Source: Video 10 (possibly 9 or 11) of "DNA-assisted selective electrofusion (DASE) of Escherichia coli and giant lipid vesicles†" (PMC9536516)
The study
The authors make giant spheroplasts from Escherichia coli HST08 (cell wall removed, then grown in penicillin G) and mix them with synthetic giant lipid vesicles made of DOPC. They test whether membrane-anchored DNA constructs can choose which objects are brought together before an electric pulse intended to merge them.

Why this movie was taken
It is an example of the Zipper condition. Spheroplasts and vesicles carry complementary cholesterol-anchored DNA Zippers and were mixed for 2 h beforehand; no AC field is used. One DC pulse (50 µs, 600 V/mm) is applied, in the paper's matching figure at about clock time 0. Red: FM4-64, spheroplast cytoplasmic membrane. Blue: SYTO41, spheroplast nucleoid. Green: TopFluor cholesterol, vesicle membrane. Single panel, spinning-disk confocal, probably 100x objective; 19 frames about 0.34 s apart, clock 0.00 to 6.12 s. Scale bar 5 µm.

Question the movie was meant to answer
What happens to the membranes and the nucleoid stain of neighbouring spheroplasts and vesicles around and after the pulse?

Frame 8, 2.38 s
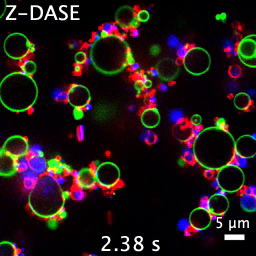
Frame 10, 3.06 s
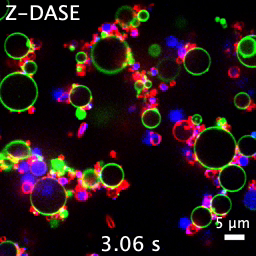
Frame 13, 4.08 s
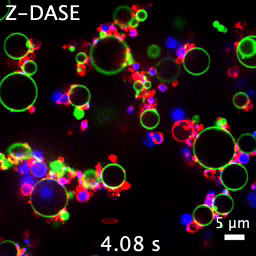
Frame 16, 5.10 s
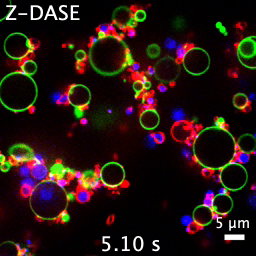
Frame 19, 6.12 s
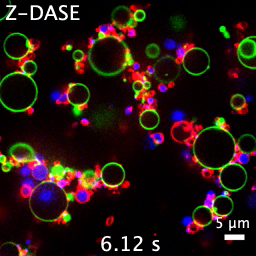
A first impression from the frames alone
The enclosed nucleoid stays parked off-centre and hardly wanders. Seen: from 3.40 to 6.12 s the SYTO41 mass, about 3 µm wide, keeps nearly the same offset from the hybrid's centre, roughly 1.5 µm toward the former bacterial side, and moves with the hybrid. Established: a free 3 µm sphere in water has a Stokes–Einstein D of about 0.15 µm²/s, so it should wander about 1 µm in this plane over 2.7 s. By eye the wander is only a few tenths of a micrometre. Inference: the chromosome may still be tethered to bacterial membrane patches (for example by transertion), held by extended DNA loops that make up the surrounding haze, resting on the vesicle floor, or in a lumen thickened by cytoplasm. The earlier notes mention its cohesion but not its lack of motion.

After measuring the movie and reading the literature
Bacterial DNA barely moves in one hybrid
In the one bacterium-vesicle hybrid that could be tracked, the DNA clump stays about 1.6 µm off-centre and hardly wanders for 2.7 s, which a slightly larger-than-visible blob slowed by the nearby walls could do without any tether, although neither cause was tested.

First, what is missing: this is one hybrid and one nine-frame track, with no z-stack, bead control or tether block. The stillness is seen; its cause is untested.

When a wall-less E. coli fuses with a lipid vesicle, its chromosome enters a much larger container. The first reader noticed that the DNA mass in the lower-left hybrid then hardly wanders, and suspected a tether, among other causes.

The stillness is real in 1 of 1 trackable hybrid. Relative to the fitted rim, the mass stays 1.34-1.70 µm off-centre from 3.40 to 6.12 s. The hybrid travels 1.3 µm and the mass goes with it, with net relative movement under 0.2 µm. Blobs injected into the same frames were recovered to 0.01-0.03 µm, and 0 of 120 tracks at the reader's rate were so still. Other objects visibly moved. Before 3.40 s the mass was still moving inward, and later it brightens by about 60%, so movement in depth is possible.

The inference does not follow. It assumed a sphere in unbounded water. Here the vesicle was filled with 340 mM sucrose, and wall drag reduces the expected D to 0.043 µm²/s for a 1.5 µm radius, 0.020 for 2.0 µm and 0.011 for 2.36 µm, the parent spheroplast's radius. Tracks simulated at about 0.02 are compatible with the data. A haze around the core makes the larger radii plausible, but the effective radius was not measured.

Several results go against this reading. A sphere the size of the bright core is disfavoured: at 0.041, only 2.5-11% of injected tracks are as still, and a simpler simulation at 0.05 gives 0.05-3.6%. At 0.011 the observed frame-to-frame motion is larger than in 97.5% of tracks although the total spread fits. A probable keyframe jump may explain this, but so would a soft tether. An extruded blob outside any vesicle is equally still. The rim ends about 5% larger than area-conserving fusion predicts. Against a tether, the core edge stays about 2 µm from the in-plane rim.

Five other movies gave no trackable replicate. The paper reports nucleoid spreading without tracking in the parts read; its Fig. S5 shows another Zipper hybrid with off-centre stain. The nearest outside work opened reports cohesive released chromosomes expanding over minutes.

Verdict: a correct observation in one hybrid, most likely ordinary hindered motion. A tether is neither shown nor excluded.

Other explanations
1. Tether to bacterial membrane or transertion links (about 12%). For: bacterial-side offset, MSD without clear growth, a still extruded blob outside. Against: core edge 1.8-2.3 µm from the nearest in-plane rim; no filament seen. Untested: no inhibitor data.
2. Haze of DNA loops touching the wall, or lumen thickened by cytoplasm (about 15%). For: haze extends towards the rim. Cannot be told from a larger hydrodynamic radius.
3. Resting on the vesicle floor (about 3%). Against: the rim section (18.3-19.3 px) equals or exceeds the area-conserving fusion of the 16.0 and 9.0 px parents (18.3 px), placing the plane near the equator (inference); estimated settling about 0.04 µm/s. Caveat: the final radius exceeds that prediction by 5%, unexplained (swelling or extra fusion). No z-stack.
4. Codec effects or blue from a nucleoid above or below (about 5%). For: keyframe jump, chroma blocks, brightening mass. Against: at most about 1% of lumen pixels unchanged between frames; the mass follows the hybrid's 1.3 µm movement while an intact neighbour does not move.

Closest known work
PMC9536516 (source, opened): same system; off-centre SYTO41 in Fig. S5; no motion analysis. Left as new: only the in-plane wander of one mass.
PMC12618494 (nearest outside paper, opened in passages): released E. coli chromosomes stay as blob-like structures, expanding over about 10 min in 2D compartments; same cohesion, different geometry; the passages read track a plasmid (D about 1.7 µm²/s), not the chromosome centroid.
PMC11873781 (opened in passages): B. subtilis spheroplast lysis and chromosome expansion in microchambers; area and radius of gyration, not wander.
PMC12009437 (opened in passages): membrane-proximal nucleoid in living E. coli, attributed to transertion; supports a tether as an idea only.
PMC9354240 (search result only, not opened): confinement and motion of active microparticles in lipid vesicles.

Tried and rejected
Rejected: frozen lumen, tracker blindness (injection), general immobility of the scene (moving objects). Not rejected: soft tether, viscous lumen, axial motion. Five other movies gave no replicate; none was Z-DASE, a poor choice from unlabelled files. Simulations assumed uniform D, reflecting walls and a hard sphere. Of seven literature searches, four targeted isolated or encapsulated nucleoids and one hindered motion in vesicles; the titles and openings returned showed no measurement of a whole nucleoid's wander inside a vesicle.

